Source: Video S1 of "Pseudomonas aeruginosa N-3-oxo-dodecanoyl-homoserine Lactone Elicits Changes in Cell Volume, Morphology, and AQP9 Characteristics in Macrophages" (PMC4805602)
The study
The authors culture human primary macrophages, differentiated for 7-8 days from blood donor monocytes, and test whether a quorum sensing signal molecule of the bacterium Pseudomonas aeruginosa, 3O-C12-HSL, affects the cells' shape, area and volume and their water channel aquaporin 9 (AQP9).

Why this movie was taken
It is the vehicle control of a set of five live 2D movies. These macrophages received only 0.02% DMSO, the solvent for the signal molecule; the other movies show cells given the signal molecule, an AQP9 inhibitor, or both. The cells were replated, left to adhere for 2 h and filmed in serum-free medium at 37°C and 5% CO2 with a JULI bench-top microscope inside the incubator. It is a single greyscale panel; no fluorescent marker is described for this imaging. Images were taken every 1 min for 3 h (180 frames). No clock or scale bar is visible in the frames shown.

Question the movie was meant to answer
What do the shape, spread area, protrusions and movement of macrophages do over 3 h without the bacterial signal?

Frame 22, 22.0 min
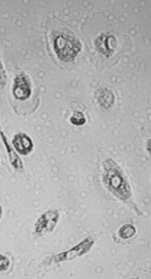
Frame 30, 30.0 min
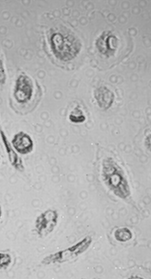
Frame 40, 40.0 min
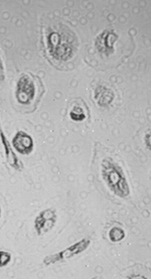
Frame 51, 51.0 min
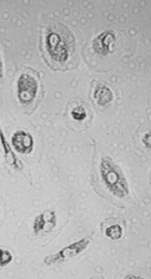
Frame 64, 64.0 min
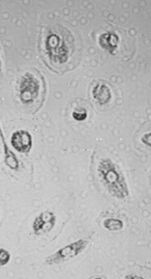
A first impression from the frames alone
The oval cell's protrusion appears to travel around its perimeter, once in each direction. SEEN: from about 22 to 51 min the thickest fold of the rim moves from the lower flank, along the side facing the cap-like cell, to the shoulder facing the darker topmost cell, while the body hardly turns. From about 139 to 180 min the dominant lamellar arc appears in turn on the far side (139-149), over the top (154-164) and on the flank facing the topmost cell (169-180), which is the opposite sense. My notes treated these as separate local redistributions. INFERENCE: each passage may be one laterally propagating zone of actin assembly, so that protruding sectors hand over to neighbouring sectors instead of being chosen at random. KNOWN: travelling actin and ruffle waves occur in several spreading cell types, usually with faster circuits, so a sweep lasting about half an hour would be notably slow. Alternative: unrelated arcs forming by chance in adjacent sectors.

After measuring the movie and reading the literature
A macrophage's frilled edge sometimes spreads sideways
In two of six untreated human macrophages scanned, the protruding edge spread sideways along part of the rim over 10-35 minutes; in the cell of interest only one of four such passes was an arc that travelled as a whole, and no wave circled the cell.

What could not be tested comes first: there is no actin reporter or inhibitor, so mechanism is inferred, and the other movies could not decide whether this repeats. My generic scan flagged at least one window in 16 of 17 cells, so it is not specific, and its hits were not checked by eye.

A macrophage puts out thin sheets at its margin. Does the active sheet appear afresh each time, or slide along the rim? I tracked the target cell's body, masked it and mapped rim strength by angle and minute. The refutation test, arcs that only appear and vanish in place, fails: four bands slope. They are of different kinds.

From 26 to 53 min the right-flank arc lengthens upward, but also the other way; it is a widening lamella and does not beat the null (p .08-.34). Three later passes run clockwise. From 78 to 100 min, unlisted by the reader, one end creeps from 224 to 140 degrees while the other stays put; this beats the null only for the narrowest blocks. From 126 to 160 min both ends move at about 2.2 deg/min at every threshold, the one arc of four that truly travels. From 161 to 172 min an arc at the top unzips at about 10 deg/min down the right flank. The last two beat the null at all block sizes (p .01-.02), but the windows were chosen after looking and are uncorrected. Along fixed axes the edge advances and retreats.

Two results count against the reader's wave. The 139-180 min sweep is not continuous: at 158-161 min a new arc starts while the old remnant remains. And the body axis turns clockwise too in the second and third passes, more slowly than the arcs, while the body lengthens and shifts in the fourth. So turning of the whole cell is a serious rival that these data cannot separate.

One other cell of the six scanned in this movie, the large oval at right, shows two clockwise handovers on its left flank at about 4-5 deg/min; the later one beats the null, the earlier is marginal.

The best reading is lateral recruitment of ordinary lamellipodial protrusion, in parts of the rim only. A wave circling the cell is not supported.

The source paper's Fig 1, Fig S1, Table S1, Table 1 and the text I read report area, polarity and lamellipodia counts, not lateral propagation. The behaviour is known: PMC3914813 states that protrusions travel along cell perimeters and that lateral waves circle spreading cells; faster relatives occur in amoebae and microglia. What remains is a slow example in two resting human macrophages.

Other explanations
1) Unrelated arcs by chance in neighbouring sectors. For: A p .08-.34, B p .15-.17 at wide blocks, the C/D gap. Against: minute-by-minute continuous ends in B, C and D. About 0.15 overall; the likeliest account of the C to D join.
2) Turning or repolarisation of the whole cell. For: the body axis turns clockwise in B and C, and D coincides with elongation and displacement. Against: arc ends move faster than the axis in B and C (about 2-3 versus 1-2 deg/min), and the centroid moves only a few px in each. Cause and effect cannot be separated here. About 0.3 for B and C, 0.5 for D.
3) Contact cues from neighbours: not tested. About 0.15.
4) Artefact of drift, focus, static rings or centre. Drift is under 1 px, static ridges subtracted, arcs visible by eye; but centre choice changes A and B slopes. About 0.05.
These are not mutually exclusive.

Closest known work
Nearest: PMC3914813, Formation of Transient Lamellipodia (opened). It states that protrusions travelling along the cell perimeter have been observed, that various spreading cells show lateral waves round their circumference (citing Dobereiner 2006, not read by me), and that bulges travel laterally in different directions. Same behaviour; what differs is cell type and slower pace.
PMC3305346 (opened): Dictyostelium protrusive activity travels along the boundary, at least 21 um/min; faster.
PMC6705860 (opened): microglia; peripheral ruffles of about 6 s period called essentially lateral waves, biased before turns; far faster, no propagation listed in its table.
PMC7380942 (opened): propagating Rho GTPase waves linking front and rear; different geometry.
PMC3542403 (review): tried, not available.
Left as new: only a slow example in two resting human monocyte-derived macrophages.

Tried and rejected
- Unmasked kymograph: dominated by body texture and static rings.
- Loosely seeded arc-end tracking: jumped to the other arc for C; redone with a better seed and three thresholds.
- Fixed-centre onset fits: unreliable for A and B.
- Generic scan of 17 cells in 4 of the 5 movies: 6 of 13 windows flagged in the target and in the right-hand oval cell, but 5 in a translating small cell, up to 4 in cells of other movies, and at least one in 16 of 17 cells, so it cannot serve as evidence of repetition or absence.
- A single continuous circuit: rejected by the gap at 158-161 min.

